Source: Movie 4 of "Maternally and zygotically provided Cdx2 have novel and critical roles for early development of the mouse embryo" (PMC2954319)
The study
The authors reduce Cdx2 in mouse embryos from the zygote stage by several independent methods, culture the embryos, and follow every cell by time-lapse microscopy to test whether and when Cdx2 is needed before implantation.

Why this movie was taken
It belongs to the experiments with a Cdx2-specific siRNA, used as an independent check on knockdown with long double-stranded RNA. The zygote was injected with the siRNA; DsRed mRNA was co-injected to confirm injection but is not shown here. Left panel: DIC image of the embryo. Right panel: three-dimensional reconstruction of the tracked positions of cell centres (SIMI Biocell software), on black. Red spheres mark live cells; white is the code for cells that have just died or are about to die. According to the methods, filming began at the late 2-cell stage, with 15 focal planes every 15 min for about 72 h. The file has 222 frames; no clock or scale bar is visible in the frames supplied, and the exact time per movie frame is not stated.

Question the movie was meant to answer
How does an embryo given Cdx2 siRNA as a zygote develop over time, in cell division, cell shape and arrangement, and cell survival?

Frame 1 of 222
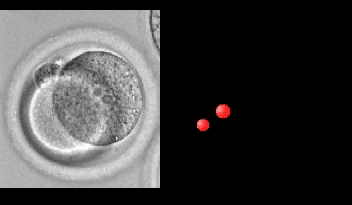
This is a mouse embryo at the 2-cell stage, both blastomeres alive, starting preimplantation development on largely maternal stores. The two large granular cells overlap along the line of view, the tracking shows two live centres, and a small polar body, left from meiosis, sits beside the cleft between them inside the zona pellucida. Small round bodies near the middle of the in-focus cell are probably nucleoli, which would place it in interphase.

Normally the embryo cleaves without growing, so each division halves cell size. At the 8-cell stage, E-cadherin adhesion and cortical tension flatten the cells together (compaction), and each acquires an apical pole. Later divisions and cell rearrangements yield inner cells and polar outer cells. The outer cells form the trophectoderm, an epithelium that seals and pumps fluid to open the blastocyst cavity. Cdx2, sustained in outer cells by YAP–TEAD4 activity, supports trophectoderm fate.

The siRNA should direct RISC to destroy Cdx2 transcripts, including any maternal mRNA as well as new embryonic mRNA, though existing protein would persist until it turns over. Two rounded, intact blastomeres show that this embryo survived injection and completed first cleavage; whether it can compact, cavitate and keep its cells alive remains open.

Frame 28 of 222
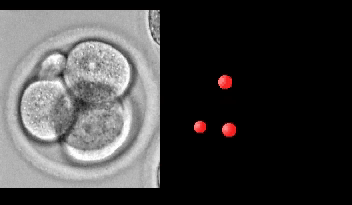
Both blastomeres have completed their second cleavage, one ahead of the other, taking the embryo to four cells. In the in-focus blastomere, the round bodies gave way to a single larger one, then vanished. That supports reading them as nucleoli, which probably coalesced late in interphase and then disassembled as CDK1 drove entry into mitosis. A furrow then cut this cell into two similar daughters without overall growth, while its sister stayed large and undivided.

The sister divided about eight frames later (about 2 h at the planned 15-min interval), within a single frame step. Its one large outline was replaced by a smaller cell beside the polar body and another on the opposite side, beneath the first blastomere's lower daughter. A lag of this size between sisters is usual in mouse embryos. The tracking shows only three centres, but it also recorded the first division about eleven frames late, so it is lagging.

The blastomeres remain rounded and weakly apposed, as expected before compaction. None is marked dying, so the siRNA has not blocked this cleavage; strong Cdx2 expression normally comes later.

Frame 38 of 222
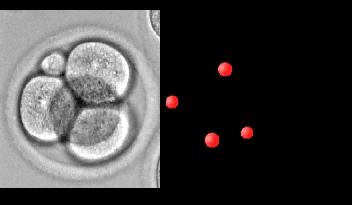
The embryo is now a settled 4-cell embryo, and its blastomeres are probably in interphase. The tracking has gained a fourth live centre: the single deeper one was replaced by two, one over the cell beside the polar body and one behind the lower cell. That cell kept its size and outline throughout, so the new centre most likely records the earlier division late, supporting the four-cell count.

The two sister pairs lie roughly crosswise, close to the tetrahedral packing common in 4-cell mouse embryos. A bright round body has become clear within the cell beside the polar body, as one already was in the upper cell. These are probably nucleoli or their precursors in re-formed nuclei, although focus could contribute.

The blastomeres remain distinct and uncompacted, as expected at this stage, and none is marked dying. Normal Cdx2 expression would still be low, so continued survival does not yet test its later role.

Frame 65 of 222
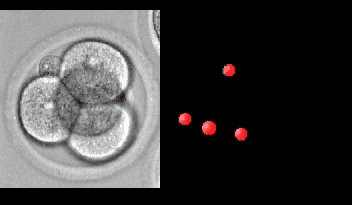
The embryo has stayed at four cells throughout and is probably passing through the long interphase before its third cleavage. The bright nucleolus-like bodies in the upper cell and the cell beside the polar body persist, with no rounding into mitosis or cleavage furrow. DNA replication and the build-up of embryonic transcripts and proteins for the 8-cell stage probably occupy this time, though the images cannot tell S phase from G2.

The fourth blastomere slowly shifts toward the upper cell: its dark overlap there widens while its overlap with the lower cell shrinks. It spans all three neighbours rather than mainly the lower cell, as I first suggested. Weak adhesion probably lets it slide or roll. The gaps between blastomeres narrow slightly, but their rounded outlines and deep clefts show no compaction.

The polar body becomes paler and more sharply outlined, perhaps from degeneration or a focus change. All four blastomeres remain intact and coded live, so the siRNA has caused no visible defect yet.

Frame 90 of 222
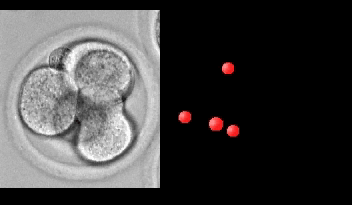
The embryo has begun its third cleavage after a long, quiet 4-cell interphase of about 60 frames (about 15 h at the planned interval). For most of the interval the four blastomeres kept their rounded shapes, and the fourth cell's drift toward the upper cell did not continue. The nucleolus-like bodies then faded from the cell beside the polar body and from the upper cell, perhaps as they entered mitosis, though focus could hide them.

The fourth cell probably divides first. Its broad overlap with all its neighbours breaks up within one frame, and a smaller, complete round outline now overlies the upper blastomere, about four-fifths of a 4-cell blastomere's diameter, as expected when volume is halved. Another dark overlap lies over the lower blastomere and probably marks the other daughter. Two frames later the lower blastomere stretches toward the upper cell and pinches at its waist: this is a cleavage furrow, made as the cytokinetic ring tightens around the elongating spindle. The cell beside the polar body is still round and whole.

The tracking still shows four live centres, lagging as before. No compaction or death is visible, so knockdown has not obviously impaired survival or entry into this cleavage.

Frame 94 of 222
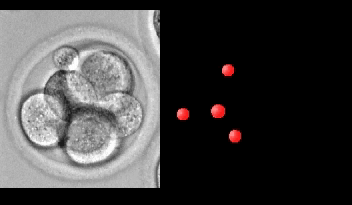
The embryo is now moving rapidly through its third cleavage, towards eight cells. The lower blastomere, already pinched at its waist, finishes dividing within one frame: a smaller round cell stays in its place and its sister appears on the side opposite the polar body. In that same frame the cell beside the polar body stretches inward past the polar body, as expected when the anaphase spindle elongates, and one frame later it has split into two smaller cells. One daughter keeps the old place and the other slides over the embryo's centre. That supports its lost nucleolus-like body as a sign of mitotic entry. With the fourth cell already divided, three of the four blastomeres have cleaved within about four frames (about an hour at the planned interval), so they are still closely synchronous.

The new cells then shift only slightly, as freshly divided, weakly adherent cells settle against their neighbours. At least five outlines are clear, and overlap hides more. The tracking still shows four centres, so it is plainly lagging.

The cells remain rounded and uncompacted, with none marked dying. The siRNA has therefore not prevented these blastomeres from dividing.

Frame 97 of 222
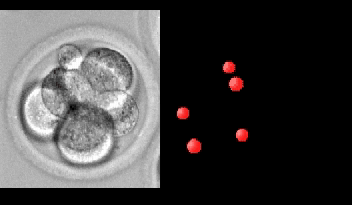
The embryo is settling after the burst of third cleavage, and no new furrow appears. The tracking gains a fifth live centre because the near, central one is replaced by two, which move apart toward the upper and lower cells, quickly at first and then slowly. Because the matching round cells were already present, this is probably a late record of the fourth cell's division. It supports one daughter overlying the upper blastomere and places the other over the lower cell. The lower territory therefore probably holds two cells, this nearer one and the deeper daughter of the lower blastomere, whose pale edge shows beyond it and whose own centre stays in place.

The nearer lower cell slides toward its neighbour on the side opposite the smaller round cell, and the cell under the polar body overlaps that neighbour more. Weak adhesion probably lets the newly divided cells repack within the zona. A curved boundary grows clearer within the upper territory, consistent with two overlapping cells, though focus may contribute.

Five centres still undercount the embryo. The cells remain round and uncompacted, and all tracked centres are live.

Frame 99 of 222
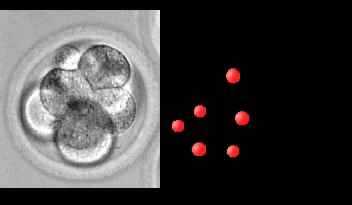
The embryo has almost completed its third cleavage and probably has at least seven cells, while the new daughters repack. The tracking now separates two more sister pairs, first on the side of the smaller round cell, then in the territory of the cell beside the polar body. Both are late records, because the original lower blastomere was already seen to pinch in two, giving the smaller round cell, and the cell beside the polar body was already seen to split.

Only six centres are visible, but the deeper upper one slid behind the nearer one before disappearing. It is most likely hidden, not lost, since none was coded as dying. Whether the original upper blastomere has divided is not settled, but a dark, out-of-focus edge deepens beyond the smaller round cell, where a deep daughter could be arriving.

The upper outline becomes rounder as its paired contours merge, consistent with two cells aligning along the view. It meets two neighbours along clearer, straighter borders, probably reflecting local repacking or slight adhesion. Deep clefts remain, so the embryo has not compacted. Cdx2 siRNA still causes no visible death.

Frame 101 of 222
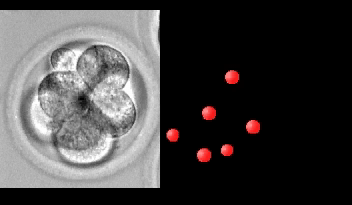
The embryo is still repacking after its third cleavage, without a clear new furrow. The cell on the side opposite the polar body extends inward and overlaps the upper territory, softening the straight border seen earlier. It may be sliding and flattening against its neighbours, although an overlapping daughter could also lengthen its outline. The cell beside the polar body covers more of the deep cell behind it, and a dark focus sharpens where several cells meet at the centre, probably from overlapping membranes.

In the tracking, the pair in that cell's territory separates abruptly and then settles, its inner centre appearing larger and so probably nearer the viewer. The two lowest centres draw together as the neighbouring one moves outward. Weak adhesion and cortical tension probably drive these rearrangements within the zona.

A contour reappears inside the upper outline, again favouring two stacked cells over one. Deep outer clefts show that compaction is not established. All six visible centres remain live, so the siRNA causes no visible death.

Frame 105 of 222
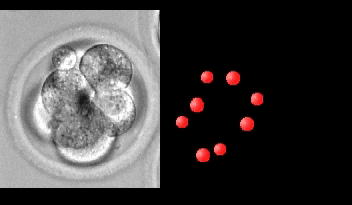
The embryo has most likely reached eight cells, and all four blastomeres have now divided. In the tracking, the hidden deeper centre begins to emerge from behind the near upper one, then is replaced by two deep centres. These pause and then move apart, one toward the polar body and the other toward the cell on the opposite side. With no matching furrow in view, this is probably a late record of the original upper blastomere's division, resolving my earlier doubt. Eight live centres also confirm that the missing one was hidden, not lost.

Four centres appear nearer and four deeper, so the cells probably form two staggered layers, a packing that weak adhesion and confinement by the zona would allow.

The cell beside the polar body and the lower cell now share a smoother, less distinct boundary. This may be early flattening through E-cadherin contacts, but overlap could produce it too, and deep clefts around the upper cell show that compaction is not established. Cdx2 siRNA has not blocked the third cleavage, and no cell is coded dying.

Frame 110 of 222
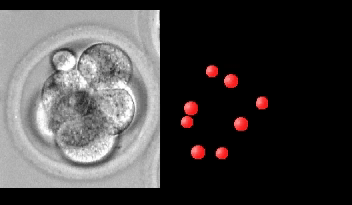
The embryo stays at eight cells, all tracked centres live, with no new division. The whole cluster probably rolls slightly within the zona: the four nearer centres mostly shift one way and the four deeper ones the other, bringing the pair below the polar body close together and separating the lowest pair. Such opposed motion fits tilting better than eight independent migrations, although sliding of weakly adherent cells could contribute, and the reconstruction alone could not exclude a view change.

The contours of the cells opposite the polar body gradually align into one rounder outline. A clearer curved boundary also returns between the cell beside the polar body and the central one over it, so overlap, rather than the early flattening I suggested, better explains their earlier smooth border. A pale round zone emerges in the upper cell, perhaps an interphase nucleus, though an overlapping neighbour or focus could produce it.

Deep clefts persist, so compaction has not begun visibly. Any effect of Cdx2 loss on later development remains untested.

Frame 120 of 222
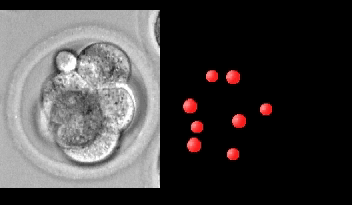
The embryo remains at eight cells, with all eight centres live and no new division, while its cells keep shifting and may be starting to flatten together. The nearer centres drift mainly one way and the deeper ones the other, opening the tight pair below the polar body and parting the lowest pair. This steady, opposed motion supports a slow roll of the cluster, although the lowest deep cell also moves sideways, so some individual sliding is likely.

The upper cell gradually loses its separate rounded inner edge and now meets the cells below it along straighter borders, as the gap between it and the polar body closes. The cell beside the polar body also looks wedge-shaped. Early E-cadherin contact spreading and cortical tension could produce this, but rolling changes the overlaps too. Clear notches remain on the outer surface, so compaction is at most beginning. The siRNA has caused no visible cell death through this part of the 8-cell stage.

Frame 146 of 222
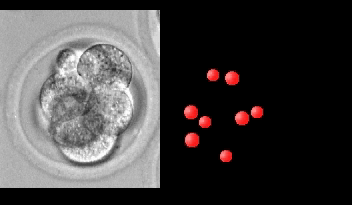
The embryo is still at the 8-cell stage, and compaction is not established. From the end of the third cleavage to now is about 50 frames, roughly four-fifths of the whole 4-cell stage. In normal mouse embryos contacts widen soon after the third cleavage, and only about 7 h separate the third and fourth cleavage waves [PMC8096435], so here compaction looks late or weak. A Cdx2 effect is only one possibility, since slow development in culture could do the same.

For most of the interval the cells change slowly, keeping straight borders between the upper cell and its neighbours. Then, over two or three frames, they rearrange. The upper cell shifts outward and the cell beside the polar body moves relative to it, while the zona stays in place, so this is not drift. The polar body goes out of focus as the upper cell regains a round inner edge and a deep cleft beside it. The straight borders may have been weak contacts that gave way, or only overlap; new boundaries crossing the central cells probably mark overlapping membranes, though a division is not excluded.

The deep centre opposite the polar body moves inward, mostly late, while another slides gradually between two nearer ones. All eight centres remain live.

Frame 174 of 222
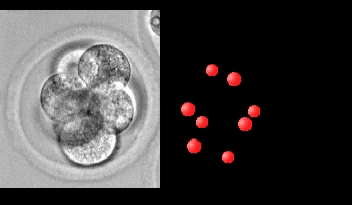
The embryo has stalled at eight cells and still has not compacted; its blastomeres separate rather than flattening together. No furrow appears and the eight live centres persist, although this stage has now outlasted the 4-cell stage in frames. Delay or arrest is therefore more likely than at the last note.

A large round outline emerges behind the upper cell, toward the polar body, early in the interval and then holds its place. The deeper upper centre moves away from its nearer neighbour at the same time, so this is most likely that existing cell sliding into view rather than a new daughter. It now probably overlaps the polar body, though focus contributes. The cell below also regains a fuller, rounder outline.

Rounded cells mean cortical tension is not being matched by spreading E-cadherin contacts. Cdx2 knockdown could underlie both the stall and weak adhesion, but poor culture or injection damage could too; these frames cannot separate them. Continued live coding suggests the stall does not follow cell death.

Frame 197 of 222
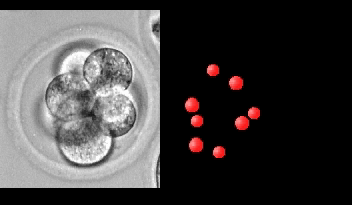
The embryo looks arrested at eight cells rather than merely slow. All eight tracked centres stay live and no furrow appears. At the planned 15-min interval, this stage has lasted about 23 h or more, whereas about 7 h normally separates the third and fourth cleavage waves in mouse embryos [PMC8096435].

The cells have not lost all motion. The lowest deep cell slides steadily toward and under its nearer neighbour. The deep cell behind the one that lay beside the polar body also shifts outward, as a blurred pale edge emerges beyond the cell lying over it. The other cells drift little. Loose contacts within the zona probably permit this sliding.

The group draws in only slightly, and its cells keep full, round outlines and deep clefts, so this is repacking rather than compaction. Without compaction or further division, it has no route yet to a sealed trophectoderm or cavity. Intact, live-coded cells point to arrest without death so far; Cdx2 loss could cause it, but culture or injection damage remains possible without a control.

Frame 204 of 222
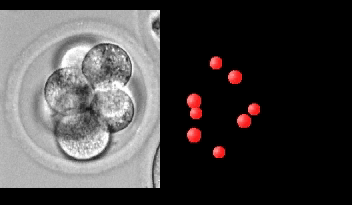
The embryo remains arrested at eight cells, with no furrow, no compaction and all eight centres coded live. Most of the late shift is not cell movement, because the zona moves with the blastomeres; this looks like drift of the field or embryo. The lowest deep centre stays still as the lowest cell's outline shifts with the zona, so its apparent separation from its neighbour is probably tracking lag.

One slower movement stands apart from the drift. The deep cell behind the one beside the polar body slides gradually further under it before the shift begins, as loose contacts would allow. The pale round zone in the upper cell fades late. If it is a nucleus, envelope breakdown before mitosis could explain this, but the cell shows no cleavage and the simultaneous shift makes a focus change more likely.

The blastomeres' smooth, intact outlines show no blebbing or fragmentation, supporting arrest without visible death. Whether Cdx2 loss causes this arrest remains unresolved.

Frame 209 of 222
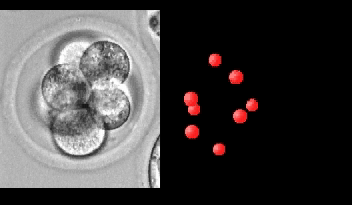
The embryo did not visibly develop over this interval: it remains arrested at eight rounded, uncompacted cells, and all eight tracked centres are coded live. Its main shift is again drift, because the zona and blastomeres move together and keep nearly the same overlaps. Most centres follow in small steps, while the near upper one stays almost still although its cell moves with the zona, so their changed spacing mainly reflects uneven tracking.

No furrow follows the fading of the pale zone in the upper cell. At the planned interval, more than an hour has passed, which weakens the mitotic reading and favours a focus change. The smooth, intact outlines imply that the blastomeres still maintain their membranes and cortical tension, without spreading their contacts. Survival and progression have therefore come apart here: the cells persist but neither divide nor compact. Whether Cdx2 loss is responsible still needs a control.

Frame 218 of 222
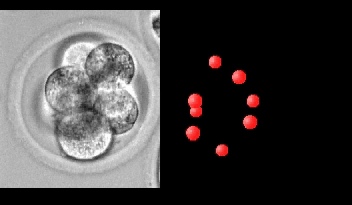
The embryo remains arrested at eight live-coded cells, but two blastomeres still move within the cluster. For most of the interval the cells hold their arrangement. Then, over two or three frames, the cell opposite the polar body and the lower cell next to it shift together toward that side of the zona, by about one-twentieth of a cell diameter more than the zona and the upper cell. Their texture softens in the same frames while the upper cell and zona stay as sharp, so they probably also moved in depth. The near tracked centre of the opposite cell makes the largest late move in the same direction, but jumps further than its outline, so part of that step is the tracking catching up. Loose contacts would let such cells slide.

Borders between the central cells blur at the same time. Contact spreading could soften them, but the deep outer notches persist, so the change in depth is a likelier cause than compaction. No furrow, blebbing or fragmentation appears. The cells therefore probably retain a working cortex while cleavage and compaction stay blocked; whether Cdx2 loss is the cause still needs a control.

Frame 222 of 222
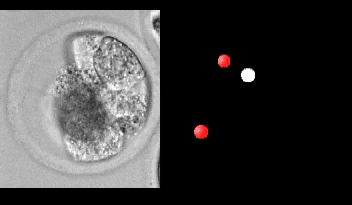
The arrested embryo now dies, its eight-cell stage ending in rapid, nearly synchronous breakdown instead of compaction. A clear, granule-free bleb first swells beside the lower cell and grows over two frames, then smaller ones appear beside the cell next to the polar body. Plasma membrane has probably detached from a failing actomyosin cortex, with water entering as ion control is lost.

The tracking codes four cells as dying, two on each side. By the next frame most blastomeres have collapsed into coarse granular masses packed against one side of the zona, and only three centres remain, one coded dying. Swelling then lysis suggests necrosis more than apoptosis, but the dying-cell code cannot distinguish them. The lower cell is still coded live despite losing its smooth outline, so that code probably lags.

This embryo therefore cleaved twice, arrested uncompacted, then died without cavitating. Such synchrony implies a shared cause: Cdx2 loss, siRNA toxicity or culture failure, separable only with controls.

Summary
The mouse embryo cleaves without growing. Normally at the 8-cell stage E-cadherin adhesion and cortical tension compact it, before outer cells build the Cdx2-supported trophectoderm that pumps the cavity. Times assume the planned 15-min interval, which is unconfirmed. This embryo began with two blastomeres, which divided at about frames 17 and 25 (4 and 6 h). After a quiet interphase of about 60 frames, its four cells cleaved again from about frame 88 (22 h); three had divided by frame 92, with a furrow visible in one, and the fourth divided out of view. The tracking, which lagged behind visible divisions, showed eight live centres by frame 103 (26 h).

Development then stopped. For roughly 115 frames (about 29 h) the blastomeres stayed round and deeply cleft, sliding against one another, with no clear furrow, compaction or cavity. Straight borders early in this stage were overlap or weak contacts that did not last; around frame 141 the cells abruptly repacked and looked rounder. Over the final few frames (about 55 h), clear blebs swelled, several cells were coded dying, and most blastomeres collapsed into granular masses. Loss of cortical support and ion control probably produced this breakdown.

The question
The movie partly answers the question. It clearly describes this embryo's course: division from two to eight cells (frames 1–103), prolonged arrest without compaction (frames 103–218), then collapse (frames 219–222). Survival held until the end, so arrest preceded visible death. Overlap and lagging tracking leave some division times uncertain, and the final frame still codes two centres live, so complete death is not shown.

It does not establish cause. One embryo, without a control-siRNA embryo or a Cdx2 measurement, cannot separate Cdx2 loss from siRNA toxicity, injection damage or poor culture. The paper's companion movies help a little. An embryo given Cdx2 dsRNA with rescuing Cdx2 mRNA compacts during its 8-cell stage and forms a cavity, which argues for specificity of the dsRNA but does not test this siRNA. Another embryo given Cdx2 siRNA compacts late and incompletely, but divides past eight cells. Complete 8-cell arrest is therefore one end of a range, not the only outcome.

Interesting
First, compaction failed along with division. In other work, mouse embryos that fail cytokinesis still continue morphogenesis on schedule, with fewer cells [PMC8096435], so arrest of division alone may not explain the round cells. A shared defect in adhesion, polarity or metabolism is possible. I am confident of the phenotype, but not of its cause. Staining E-cadherin, phospho-myosin and apical PARD6, alongside cell-cycle markers, would test it.

Second, long-lived blastomeres collapsed almost together, with blebs preceding granular breakdown. This suggests a common failure, perhaps energy or ion balance, and necrosis more than apoptosis; my confidence is moderate. Imaging ATP, mitochondrial potential, propidium iodide entry and active caspase would distinguish them.

Third, arrest came earlier than genetics predicts. Zygotic Cdx2-null embryos reach the late blastocyst, and a later study found that most embryos lacking both maternal and zygotic Cdx2 arrest, with cell death, at the morula stage, although another group saw no added effect of maternal loss [PMC4319684]. Maternal Cdx2 could therefore explain part of the difference, but arrest at eight uncompacted cells is more severe still, so an off-target or embryo-quality effect needs excluding. Rescue of this siRNA with resistant Cdx2 mRNA, and the same siRNA in maternal-zygotic null embryos, would test this.

